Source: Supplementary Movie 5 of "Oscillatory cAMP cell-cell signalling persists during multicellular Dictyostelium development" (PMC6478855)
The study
The authors express an Epac1-based FRET reporter of intracellular cAMP in the social amoeba Dictyostelium discoideum and film starving cells as they develop from aggregation to later multicellular stages, in normal and mutant strains.

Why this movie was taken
It is the control for a temperature-shift experiment on a strain with a temperature-sensitive adenylyl cyclase AcA, the enzyme that makes cAMP during aggregation. Here the parent strain Ax2, with normal AcA, is filmed at 21 °C and then shifted to 28 °C; the frame of the shift is not given. Single greyscale panel, no printed labels, clock or scale bar. It shows the FRET ratio (465/525 nm emission); a higher ratio means more cAMP in the cells, and brighter presumably means a higher ratio, though the grey scale is not explained. 20x magnification, one frame every 30 s, 444 frames, about 222 min in total.

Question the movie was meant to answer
How does cAMP signalling behave over time and space in the parent strain, and does the temperature shift affect it?

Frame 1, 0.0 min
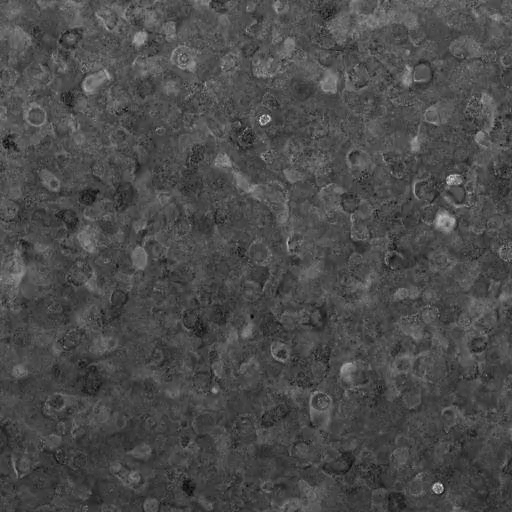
These are starved Dictyostelium amoebae of the parent strain, each carrying a cytosolic Epac1 sensor that opens when it binds cAMP, losing FRET and raising the 465/525 ratio. From other work, aggregation runs on a relay: extracellular cAMP binds the receptor cAR1, which activates AcA; the new cAMP is partly secreted to excite neighbours, while receptor adaptation and phosphodiesterases end each pulse. The result is waves every few minutes that guide cells inward, and inside the cell cAMP activates PKA, which drives developmental genes. Because AcA here is normal, warming to 28 °C should not disable the enzyme itself. Any change would therefore reflect a general effect of heat on the cells, the baseline needed to interpret the temperature-sensitive mutant.

At the start, the population shows no wavefront, spiral or aggregation stream, and the ratio is fairly even across a crowded field. One frame has no baseline, so the amoebae could be at rest, out of step with one another, or all raised at once by a pulse broader than the field. A few scattered cells or small clumps read high, but one frame cannot separate a cAMP pulse from a damaged or poorly expressing cell, and the bright rims could come from movement between the two emission images. Whether these cells can already relay will show only over time.

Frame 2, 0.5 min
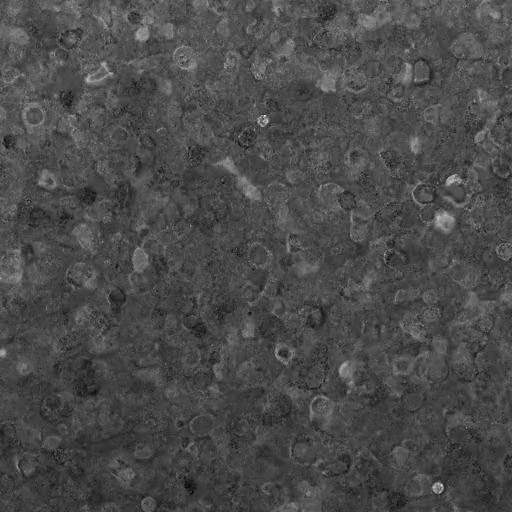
The amoebae keep crawling and reshaping, while their cAMP shows no coordinated rise: over 30 s the ratio averaged across the field is almost unchanged, slipping by less than 1%, and no group of neighbours has brightened together. Actin-driven protrusion and contraction probably account for most of the local change. One high-ratio cell goes from a filled, blunt shape to a thin, angular one with a bright edge, and another loses its smooth oval outline. Because a moving cell can shift between the two emission images, those edges are not good evidence of cAMP rising at the membrane.

Most of the scattered high-ratio cells stay high without their neighbours following, so they show no sign of triggering a relay. Thirty seconds is too short to say whether the population is at rest or at the top of a slow, shared pulse, since relay responses in other work last a minute or more.

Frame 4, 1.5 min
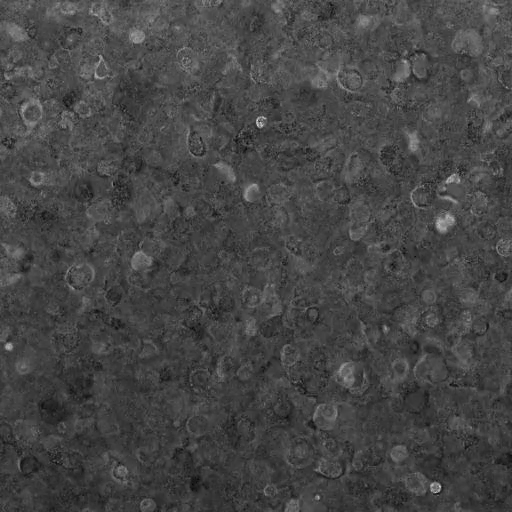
The whole population is now lowering its cAMP together. In one minute the average ratio drops by about 7%, and nearly every patch of cells across the field takes part, although each cell's change is small enough to miss by eye. A fall shared by neighbours within a minute is what the end of a cAMP pulse looks like, with AcA adapting and phosphodiesterase clearing what was made. The cells had therefore probably been high together at the start. A single decline could also come from the lamp, so a later rise is needed to confirm it.

One elongated high-ratio body near the middle of the field comes apart over the same minute. It narrows to a waist, then by 1.0 min resolves into two bodies, and by 1.5 min one is a wedge and the other a rounded cell that has moved away. This could be two touching amoebae crawling apart or one cell finishing division, which some Dictyostelium cells still do after starvation. Both stay brighter than their surroundings. The small, round, granular cells hardly move and are probably unhealthy or dead, while their neighbours keep crawling.

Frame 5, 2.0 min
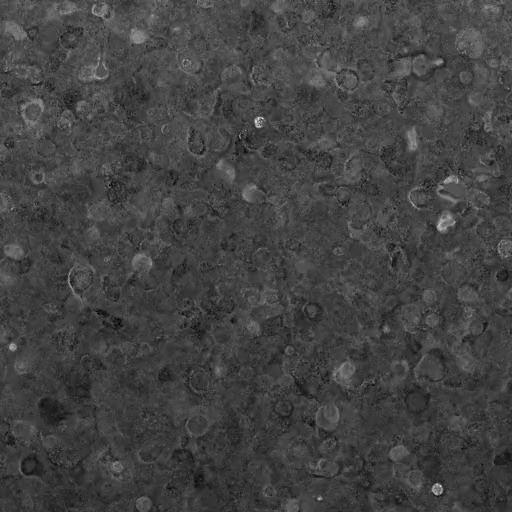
The shared fall in cAMP continues: the average ratio drops another 4% in 30 s, again in nearly all patches of cells at once. No front can be followed across the field, so either the amoebae are almost in step or a wave much broader than the field is leaving it. This strengthens the reading of a population coming down from a common cAMP pulse, presumably as AcA adapts and phosphodiesterase works.

Individual cells keep crawling. One round cell on the left draws out into a spindle with a tapered end, and one of a touching pair near the top right gains a narrow, bright-tipped projection. The spindle's interior stays low while its edge is bright, so this fits actin-driven crawling better than a local cAMP rise. Direction differs from cell to cell, as expected if no travelling gradient is steering them now.

The two bodies that parted earlier remain separate; the wedge has broadened and its partner has become more oval. That shows both are still active, but does not settle division versus two cells crawling apart.

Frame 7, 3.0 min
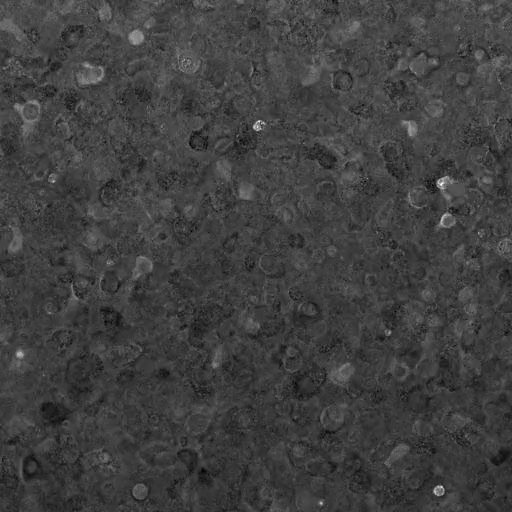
The population reaches the bottom of its shared cAMP decline. The average ratio falls only slightly between 2.5 and 3.0 min and now sits 15% below its starting level, with the different parts of the field levelling off within about half a minute of one another. The amoebae were thus nearly synchronous: high at the start, low three minutes later. Probably AcA has shut down by adaptation and phosphodiesterase has restored resting cAMP.

The two bodies that parted earlier dim along with everyone else, already weaker at 2.5 min. That weakens my view that their high ratio is a lasting property and suggests that they shared the pulse, although leaving focus could contribute. The round cell near the top stays high and did not follow.

Crawling goes on at low cAMP. On the left, one high-ratio oval cell becomes a wedge and then a narrow, bent body, while a nearby round cell draws out a tapering end. Near the top left a long thin projection is gone by 2.5 min, and the bright-tipped projection of the touching pair has shortened. Extension and retraction within 30 to 60 s fit actin protrusion and myosin-driven contraction, with no common direction.

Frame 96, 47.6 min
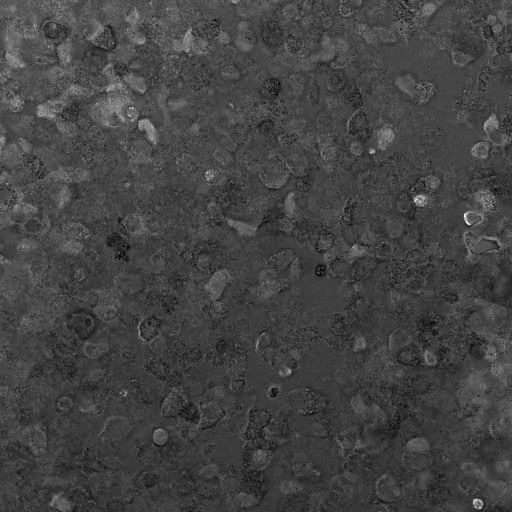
The population has kept pulsing cAMP all along: since the low point near 3 min, the average ratio has crested at about 7.5, 15, 22.6, 30.1, 37.6 and 44.1 min, each time swinging by roughly a fifth. The opening fall was therefore the end of one such pulse, and these cells could relay from the first frame. A cell-free gap stays steady through the latest pulse while the cells around it swing, so the lamp is not the cause. In each cycle AcA probably fires, then adaptation and phosphodiesterase end the burst.

The early pulses lift the whole field almost at once. The 44 min pulse is different, because it visibly travels: cells at the upper left rise from about 41 min, those at the right edge from 42.5 min, and the middle and lower field by 43.5 to 44.5 min. Most fade by about 46.1 to 46.6 min, and cells at the upper left rise again from 47.1 min, with a patch at the lower right by 47.6 min. Waves thus enter from more than one side, from sources outside the view.

Smooth cell-free gaps have opened, and at the upper left several amoebae pack into a clump that stays high between pulses, so local gathering has probably begun. With the shift frame unknown, temperature cannot be credited or excluded.

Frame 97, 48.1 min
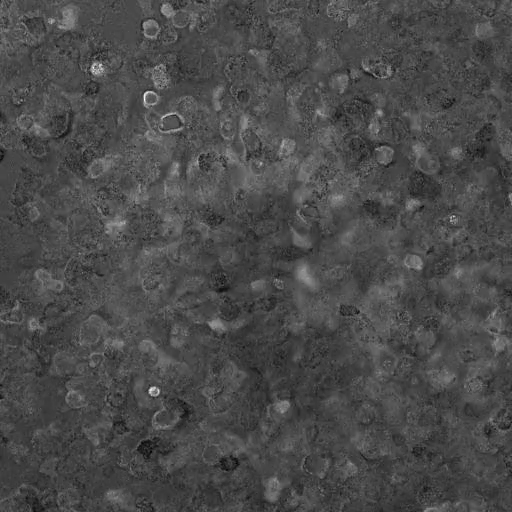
The cAMP relay probably continues across this interval, but the cells have not been rearranged: the view has jumped to a neighbouring part of the same population. The two bright-rimmed bodies, the granular cell above them and several round cells keep their relative positions but now lie at the upper left, having been near the right edge. The clump and raised cells formerly at the upper left have therefore left the view, so their disappearance says nothing about gathering or about cAMP falling.

Among the newly visible amoebae, many through the centre and right read moderately high, some as hazy patches where cells may be piled up or out of focus. The patch that was rising at the old lower right may be the edge of this larger active region, but a single view of these cells cannot show whether they are rising or falling, or which way a wave is travelling. The jump might reflect handling at the temperature shift, though that is only a guess, and no temperature response can be read from it.

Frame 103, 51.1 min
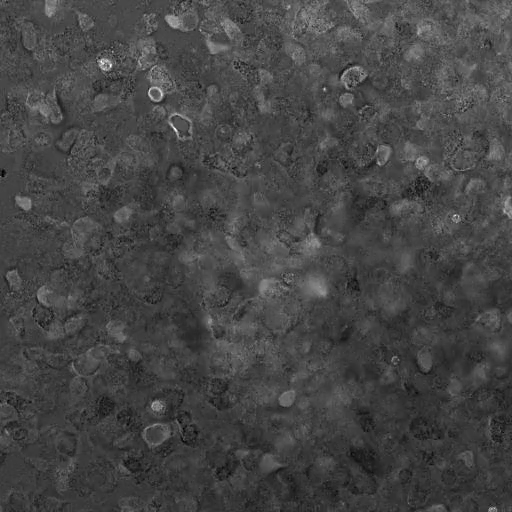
A pair of cAMP waves now crosses the newly viewed amoebae, one leaving and one being born. At 48.1 to 49.6 min a raised arc bends around a low zone in the middle of the crowd and moves away from it toward the upper left, fading by about 50.6 min. Meanwhile cells right of centre rise from about 49.1 min, and this new crest pushes into the low zone, reaching the middle by 50.1 to 50.6 min and the formerly lowest cells just left of it by 51.1 min, as the cells around it and to the lower right fall. A new crest turning into the space left by the last one suggests that the signal may be circulating rather than fired by a fixed pacemaker, but part of one turn cannot prove it. The bright-rimmed bodies barely move, so relayed signal is travelling, not cells. Probably each cell fires AcA in response to its neighbour's cAMP, then adapts, leaving a low zone behind.

A round, hazy, high-ratio body right of centre stays high throughout, so it is probably piled-up or out-of-focus cells rather than part of the crest; whether it helps pace the waves is unclear. Relay clearly survives the change of view, but the temperature remains unknown.

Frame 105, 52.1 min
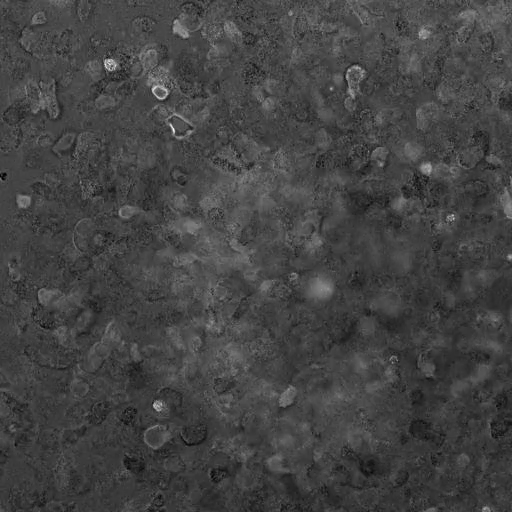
The cAMP wave opens into a crescent as it spreads outward through the amoebae. Cells left of the middle that were still low at 51.1 min read higher by 51.6 to 52.1 min, while many to the right of the middle and near the upper right fade. Most cells at the far left have not yet joined. This strengthens the earlier reading of relay: as cells at the front switch on AcA, those behind probably adapt and clear their cAMP.

The raised zone is one continuous curve, running from above the middle, round its left side, to cells below the middle and the hazy streaks at the lower right. Both ends of the crescent stop inside the crowd. In other work on this organism, the ends of such a broken wave curl and become a pair of rotating spirals (PMC10027319). The round hazy body near the centre stays high, so it is not simply following the pulse.

Individual cells are remodelling too: a smooth oval cell below the middle becomes ragged, and one at the left draws out a taper toward the right. That could be chemotaxis toward the oncoming wave, but its direction of travel is not yet clear.

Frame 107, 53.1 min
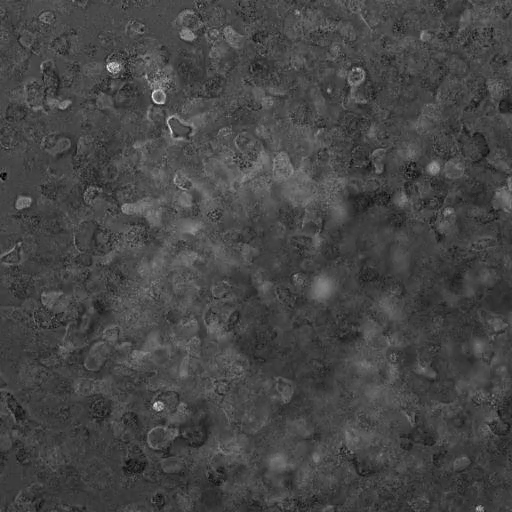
The crescent-shaped cAMP wave keeps expanding, and single amoebae now show both its phases. Left of the middle, a tapered cell with a low interior and bright rim at 52.1 min fills in and broadens to the right by 53.1 min, as neighbours below it also rise. Below the middle, the ragged cell goes from filled to a pale outline while staying almost in place, so its cAMP has probably fallen. Presumably AcA is switching on at the front, while adaptation and phosphodiesterase restore low cAMP behind it.

The raised cells form one arc from above the middle, round the left side, to the hazy cells at the lower right, and the low zone inside it has widened. The upper end has moved toward the upper right and the lower end toward the right side, so both are beginning to hook round the low zone in opposite senses. That is how a pair of counter-rotating spirals would start, and it fits a circulating signal better than repeated firing from one spot. Cells at the far left remain mostly low. The round hazy body stays high even as cells around it fall, again not following the pulse.

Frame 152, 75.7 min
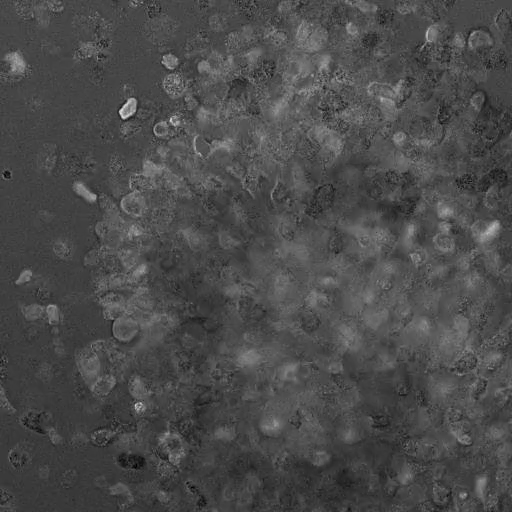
Starvation-driven aggregation is now well advanced, organised by rotating cAMP spirals. The amoebae have drawn inward over the past 22 minutes, leaving a sparse left margin beside a crowded, layered mass that is probably an early mound. Inside it the earlier crescent has developed into two spirals turning in opposite senses about points roughly seven cell widths apart at first, the upper clockwise and the lower counter-clockwise, and later farther apart. At 72.7 min the left rim is low while an arm just inside it is high; the rim rises by about 73.7 to 74.2 min, a low zone widens behind it, and the next arm winds through the right and centre by 75.7 min. The signal thus paces itself by circulating, with no need for a fixed pacemaker.

Waves now come every 4.5 to 5 min, down from 7.5 min before the change of view and about 6 min just after it. In other work a tightening spiral likewise speeds up, probably because frequent pulses make cells more excitable (PMC10027319).

Outside the rim, one high-ratio cell lengthens and advances toward the mass, opposite to the wave, as expected if cAMP guides it by chemotaxis. Several scattered cells stay high throughout, so they are not following the pulses. Relay persists, but the shift time is unknown, so heat tolerance is unproven here.

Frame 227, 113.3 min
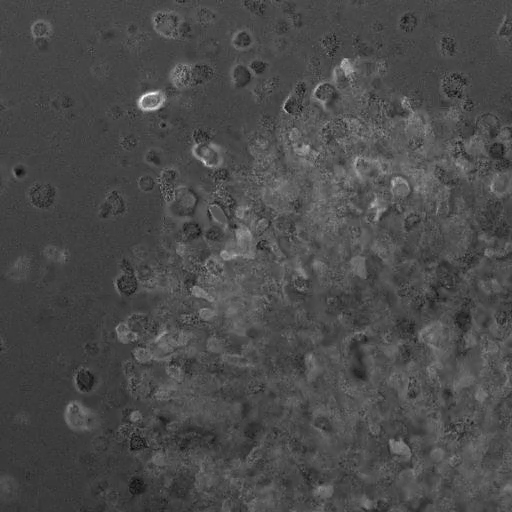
The aggregate has become more compact and relays cAMP faster than before. Its upper-left margin has drawn inward by several cell widths, leaving a rounded edge that fits a consolidating mound. At the left margin, several tapered, high-ratio cells lie roughly along the path into the mass, as chemotaxing amoebae would.

Around 111.3 min the interior is high, and the crest sweeps outward to reach cells nearer the upper-left edge by 112.3 to 113.3 min. By 113.3 min a distinct low band lies behind it, and the lowest part of the interior is already rising again. Each crest follows the last after about 3.3 min, compared with 4.5 to 5 min at 75 min, so AcA activation and recovery have probably become quicker. The fronts are broad but continuous, and their spacing across the layered cells suggests that they also travel about twice as fast as the earlier spiral arms. The spiral centre no longer shows in this view; the waves come from the lower right, where it may lie.

Several interior cells hardly shift, giving no sign of mound rotation here. Outside, many round, granular, low-ratio cells barely move and are probably non-responders or unhealthy stragglers. Signalling persists at whatever temperature now applies, but the shift time is still unknown.

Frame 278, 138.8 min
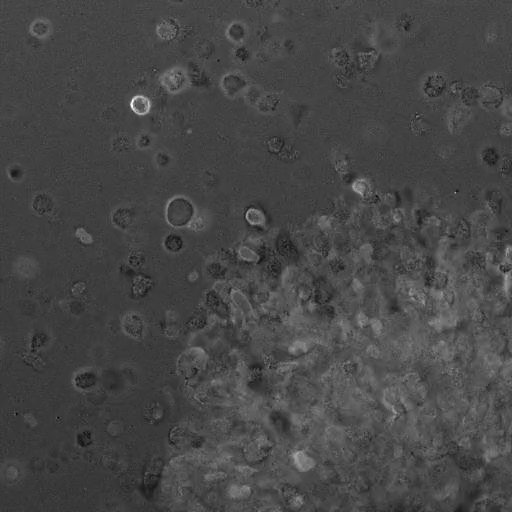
The aggregate keeps drawing inward while its cAMP relay runs at nearly the same rhythm. Since 113.3 min its upper margin has withdrawn by several cell widths and its left margin by less. Several stragglers outside hold their places, so this is real contraction of the mass, probably from chemotaxis and cell-cell adhesion, rather than another shift of view.

At 135.8 to 136.3 min the interior reads high, and the raised zone reaches the upper margin by about 136.8 to 137.3 min while the lower interior dims. By 138.3 min that margin is fading and the interior is rising again, and by 138.8 min the margin is low beside a high interior. The outward wave thus still recurs in about 3 minutes, implying that AcA activation and recovery have not slowed noticeably. Some elongated interior cells are high until about 136.8 min and then fade, probably following the pulse, though leaving focus could contribute.

The rounded, bright-rimmed cell outside stays high throughout, so it is not entrained. Relay persists, but without the shift time heat tolerance remains unproven.

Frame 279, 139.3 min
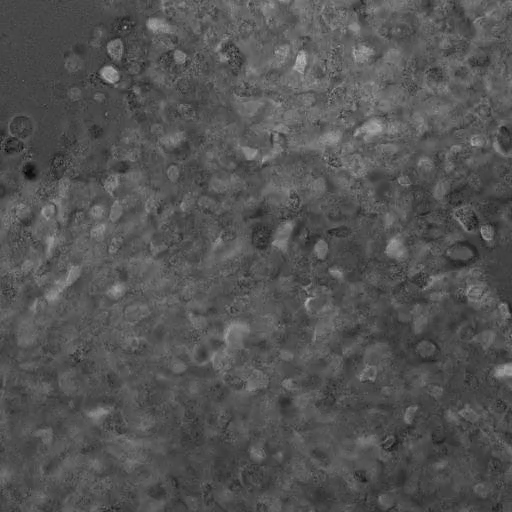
The aggregate has not spread across the field in 30 s; the view has jumped again, as at 48.1 min. Amoebae crawl roughly a cell length per minute, yet the scattered stragglers and the mound's upper margin are gone. Layered cells now fill nearly the whole view, with open space only at the upper left and a smaller gap at the right edge. I cannot match individual cells with confidence, so this could be a deeper part of the same mass or another region, and it says nothing about contraction.

cAMP is uneven among these cells: the ratio is generally higher toward the upper centre and right and lower toward the lower right. That fits different phases of a relay wave, but differences in cell depth and focus could contribute, and one view gives no direction. Scattered cells read higher than their neighbours and may be out of phase or not entrained.

Handling at the temperature shift could explain this jump, but with two jumps now seen, neither can be taken as the shift.

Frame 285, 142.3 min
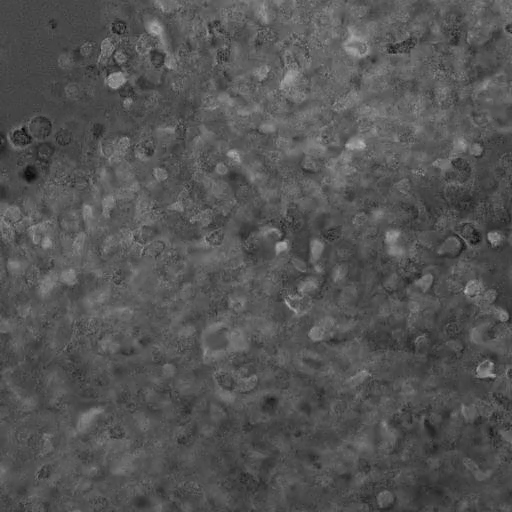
Regular cAMP waves continue in this part of the mass, about 3 min apart, although overlapping layers make each one look faint. The layered cells just above the middle are relatively low at 139.3 to 139.8 min, rise to a peak near 140.8 min and fall again by about 142.3 min, while patches on either side peak earlier or later. In the left part of the mass the crest moves upward, passing the lower cells near 141.3 min and those above them a minute or so later. In the upper part another crest moves to the right, reaching cells toward the upper right from about 141.8 min. Two sets of fronts therefore meet here, and their overlap probably explains why the pulse looks shallow near the middle. The mechanism is presumably still AcA firing and adaptation.

Individual amoebae keep crawling through the mass. A broad, high-ratio cell right of the upper centre rounds into a compact body while moving down and slightly left, and a wedge-shaped neighbour also shortens. Both stay high, as does the smooth cell at the upper-left margin, so these cells do not clearly follow the local pulse. The stragglers in the open space hardly move, showing that the view is now steady. Any temperature effect remains unresolved.

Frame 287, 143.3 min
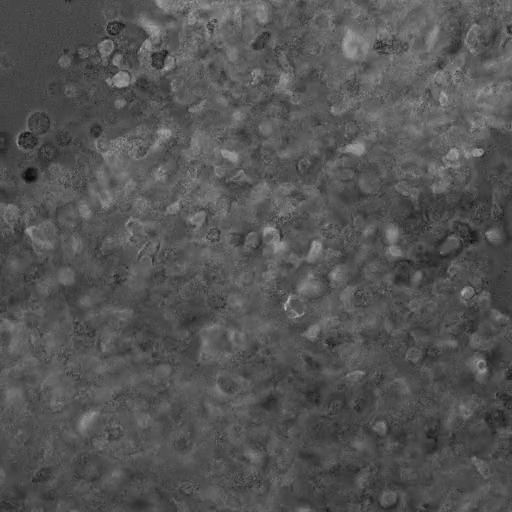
A cAMP wave is moving on toward the upper right of the mass. Around and below the high-ratio cell right of the upper centre, the ratio was raised at 141.8 to 142.3 min and has dropped by 143.3 min, while cells farther toward the upper right, which were low at 141.3 to 141.8 min, are now high. Nearer the middle the next pulse is already rising, about 3 min after the last. This fits AcA adapting behind a front as phosphodiesterase clears cAMP. Cells moving through focus add noise, but the ordered delay from patch to patch is hard to explain that way.

Individual amoebae remodel faster than the pulse changes. That same cell goes from compact to irregular, then to a wedge tapering left, almost in place. Below it, a high-ratio body resolves into an upper and a lower part, perhaps two overlapping cells sliding apart. All keep a high ratio, so they remain poorly entrained. Continued shape change shows active motility within the mass, but without the shift time this does not yet establish heat tolerance.

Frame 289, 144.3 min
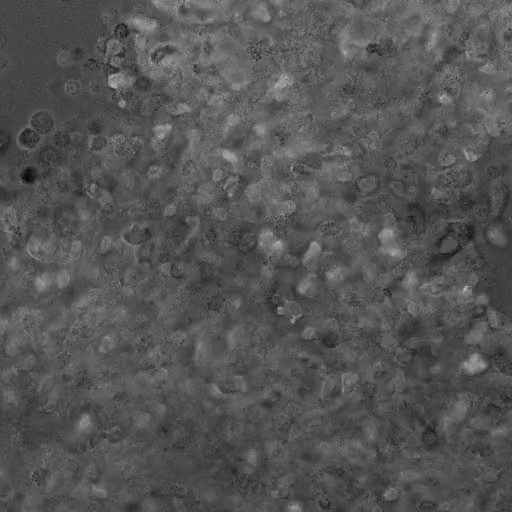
The cAMP wave passes on through the mass: cells left of the middle, raised at about 142.8 min, reach their low point by 144.3 min, consistent with AcA adaptation and cAMP breakdown. Just below them a new crest rises over the same minute, so the next front is following upward at the usual spacing of about 3 min. The parts of the mass differ because the wave reaches them in turn, not because some have stopped responding.

Within the mass, amoebae keep remodelling. The high-ratio wedge right of the upper centre thins at 143.8 min and is only a faint streak by 144.3 min. Its cAMP may have fallen, or it may have flattened or slipped beneath neighbours, so my claim that it is poorly entrained is weaker. The two bright parts below it are pressed together again, so they were not simply sliding apart. Left of the middle, a hooked cell draws out a long taper, while near the right gap a ring-like cell becomes a broad, lobed, high-ratio body. Motility therefore persists, without a temperature response that can be identified.

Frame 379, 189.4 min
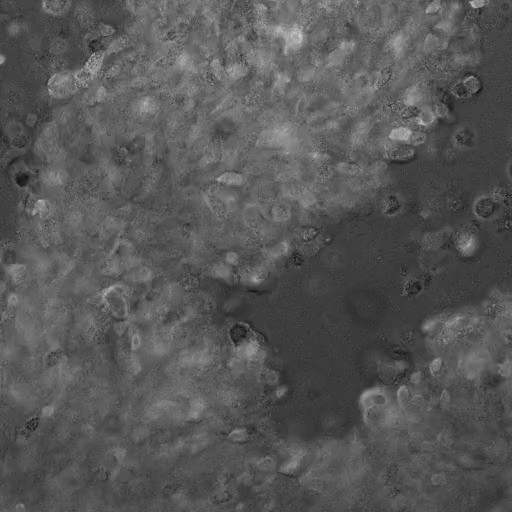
The amoebae now form thick, smooth-edged masses, one filling the upper and left field and another at the lower right, divided by a largely cell-free gap. The view has held steady since 144 min, with the same stragglers at the left margin, and the gap has grown in from the right edge. The layered sheet itself has therefore pulled apart and tightened, probably through adhesion and chemotaxis. Individual cells are harder to resolve, as expected if they are packed several layers deep.

cAMP relay is strong and very regular here. The left interior of the larger mass is high at about 187.4 to 187.9 min, low near 189.0 min and rising again by 189.4 min, while the centre and then the upper right of the mass peak and dip in turn about half a minute to a minute later each. A continuous front thus runs along the mass from lower left to upper right, repeating every 3.0 min, and the lower-right mass keeps the same rhythm. The swing is as large as in the first pulses, and the gap between the masses does not pulse.

A high-ratio cell inside loses its tail and becomes compact without fading with the tissue. At the gap, a bright-rimmed cell broadens against the lower-right mass, and at the upper-left margin another bulges outward. Motility therefore continues, but heat tolerance still cannot be judged.

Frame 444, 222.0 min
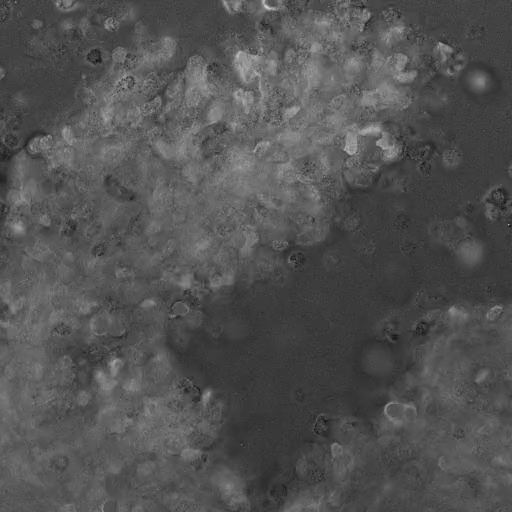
The masses are still pulling together, and cAMP waves still run through them. Since 189.4 min the upper-left margin of the larger mass has withdrawn by several cell widths, and the bridge joining the two masses has thinned so that the gap now reaches nearly to the lower edge. Hazy stragglers in the gap hold roughly their places, so this is tissue retraction, probably through adhesion and chemotaxis. Neither mass has formed a recognisable tip.

The left interior of the larger mass rises to a crest at about 219.5 to 220.5 min and falls sharply by 222.0 min, while the upper right of the mass, low at 220.5 to 221 min, is high again by 222.0 min. The front therefore still travels from lower left to upper right with undiminished swing, but crests are now about 3.5 min apart instead of 3.0 min. This small slowing could be developmental: in other work the rhythm is fastest in loose mounds and slows again as mounds tighten (PMC6345914). A low-ratio body in the left interior stretches from a crescent into a thin streak, while high-ratio cells at the gap stay high, so neither clearly follows the pulse.

If the shift came before this last interval, as the design implies, 28 °C has stopped neither relay, contraction nor motility. Its effect on rhythm or strength cannot be isolated.

